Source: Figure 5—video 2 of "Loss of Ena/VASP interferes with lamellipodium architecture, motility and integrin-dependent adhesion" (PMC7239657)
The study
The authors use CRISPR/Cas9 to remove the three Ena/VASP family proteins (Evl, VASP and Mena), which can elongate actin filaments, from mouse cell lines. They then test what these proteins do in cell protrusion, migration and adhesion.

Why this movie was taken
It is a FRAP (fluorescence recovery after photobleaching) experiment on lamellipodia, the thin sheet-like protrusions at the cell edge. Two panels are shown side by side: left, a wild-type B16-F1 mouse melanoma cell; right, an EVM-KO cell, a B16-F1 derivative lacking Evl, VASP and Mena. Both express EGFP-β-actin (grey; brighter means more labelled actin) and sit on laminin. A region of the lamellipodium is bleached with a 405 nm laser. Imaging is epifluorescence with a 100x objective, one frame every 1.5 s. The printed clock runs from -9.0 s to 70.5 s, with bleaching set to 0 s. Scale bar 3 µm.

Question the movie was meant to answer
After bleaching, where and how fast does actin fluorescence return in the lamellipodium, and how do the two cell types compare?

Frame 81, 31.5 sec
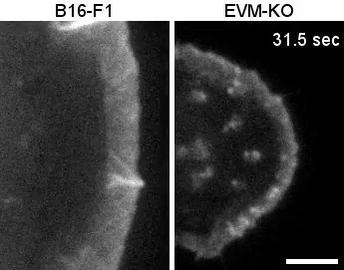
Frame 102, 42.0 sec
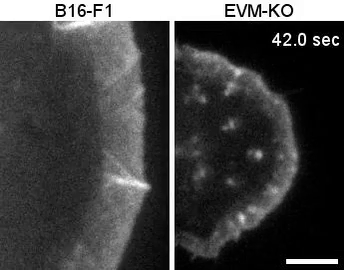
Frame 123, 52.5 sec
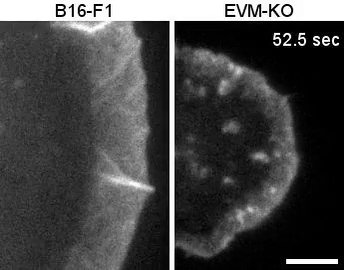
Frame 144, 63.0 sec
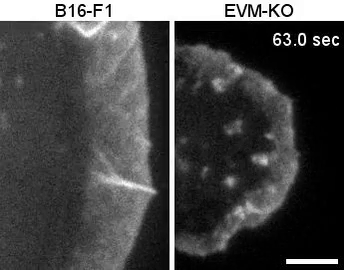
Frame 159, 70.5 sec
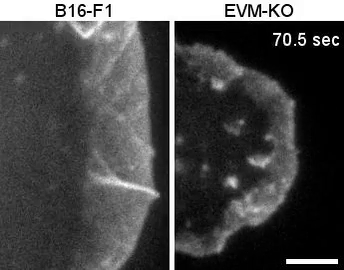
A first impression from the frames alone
The fork between the fused microspikes behaves as a fixed material mark, so the fused bundles do not keep zippering inward. After the tips fuse, the fork falls steadily further behind the tip. It keeps roughly the same distance (about 1.4 µm by eye) from the inner labelled end of the main shaft between about 31.5 and 70.5 s, while both move rearward together by about 1.2 µm. Inference: fusion is a tip event that records a 'Y' in the growing bundle. The two older shafts stay separate, held by the surrounding branched network, although crosslinkers such as fascin could in principle pull them together. This refines the earlier zipper comparison, and the fork could serve as a natural flow marker independent of the bleach boundary.

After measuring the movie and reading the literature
Merged actin spikes leave a drifting fork
In one crawling cell, two actin spikes that merged at the cell edge left a Y-shaped fork that drifted back at a speed within the range of the surrounding actin, so clear zipping of the two older arms was not seen, but slow zipping could not be ruled out and the fork did not stay a fixed distance from the arms' inner ends.

One cell and one well-tracked fork carry this report; a second, short fork on the same spike was measured coarsely. The test that would settle the question, comparing the fork with clean marks on both arms, cannot be run: the oblique arm has none, and marks on the main spike do not track before 50 s.

Two actin spikes meet at their tips about 30 s after bleaching and leave a Y. The oblique partner does not reappear beyond the main spike, so they merge rather than cross. The fork then falls behind the tip, from 0.57 to 2.89 µm.

The reader's key number does not hold. The distance from fork to the main shaft's inner labelled end shrinks from 1.64 to 1.18 µm at three thresholds. A boundary measured between the arms stays near 1.4 µm, but only to 61.5 s.

Does the fork move with the actin around it? It travels at 0.66 px/s, 39 nm/s. From 40.5 s it lies between the faster network above and the slower network below. Marks on the spike core agree within about 4 nm/s at 50-70 s, while marks on its far side are 8-9 nm/s slower than the fork. The band between the arms is mostly slower too, though it contains the arm itself and is hard to read. The angle between arms stays near 26° and later opens to 36°, not what zippering predicts. The short second fork keeps a separated stretch of 7-11 px for 22 s. A pre-bleach fork was visible too briefly to decide. Synthetic forks show that speeds 0.1 px/s (6 nm/s) apart can be told apart, but uneven flow around the real fork is a larger uncertainty.

The best account is tip fusion followed by mainly passive rearward transport. The shrinkage could come from slower flow deeper in and an unclear bleach edge, which is inference. Slow closure, up to about 12 nm/s, remains possible. What holds the arms apart is untested, since neither fascin nor the branched network is labelled.

The source paper prints the Y in Figure 5K without comment. Fusion of drifting bundles is known; the nearest paper opened says tips join and bundles then merge over their whole length, and a simulation describes inverted Ys. What is left as new is a single speed comparison, worth repeating over many events but not established here.

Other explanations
1. Slow inward zippering, roughly 5-12 nm/s, added to flow; about 0.25 as a real component. For: closing at 12-15 nm/s, faster than side marks at 50-70 s by 8-9 nm/s and than the lower band. Against: core marks at 50-70 s agree, the angle opens, the band above is faster than the fork and the second fork does not shorten.
2. Apparent shrinkage from the bleach edge (turnover, threshold, blur), true distance constant; about 0.3 as a contributor, compatible with the main account. For: rows 158-170 boundary near-constant to 61.5 s. Against: all three shaft thresholds shrink.
3. Crossing or overlap, not joining; below 0.05. No ridge on the far side; one bright shaft and tip persist. Joining below optical resolution is not directly seen.
4. Drift, focus or repeated frames; below 0.05. Repeats removed; fork, tip and inner end move at different rates and directions.
5. Flow shear turning the oblique arm (0.33 px/s at y=150, 0.60 at y=174): likely present, not separable from sideways arm motion.

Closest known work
- PMC7296148 (opened, passages), nearest: drift and fusion of lamellipodial actin bundles in fibroblasts. Tips contact in a "zipper-like manner" over seconds and interlink "before the actin bundles merge over the whole length"; bundles sit in a flowing network. Same: tip-first fusion of embedded, drifting bundles. Differs: passages read do not track a fork against flow; here the arms remain apart for about 40 s.
- PMC8553091 (opened): simulated flowing network in which microspike-like bundles merge into inverted Ys, said to resemble experiments. Same: Y shape. Differs: simulation, no fork speed in the passage read.
- PMC7239657 (source paper, opened): image shown, fork not discussed.
- PMC2910478 (not opened, abstract only): lateral filopodia motion.
- Svitkina 2003 (PMC2172658): not in the open collection; known here only through a check. A second classic was also unavailable.

Left as new: one fork speed compared with local flow, plus a coarse second fork.

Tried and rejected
- Sigmoid bleach-boundary fits in rows 140-150 and 190-202, and in rows 158-170 after 63 s: diverge or jump. Gradient-maximum rear edges: jump.
- Spike marks before 50 s: lock onto the tip halo or other features; the dark mark sits on the fork and was dropped as support.
- Correlation windows near the leading edge: give forward motion of the edge, not flow (+0.08 to +0.38 px/s; a check first window).
- Integrated flow prediction of fork travel: 19.7 px (above) and 22.2 px (below) against 23.5 px measured, but the first window of the former has the wrong sign, so not used as proof.
- Fork positions before about 26 s: crossing lies outside the cell.
- Synthetic fork at 0.95 px/s: tracker fails.

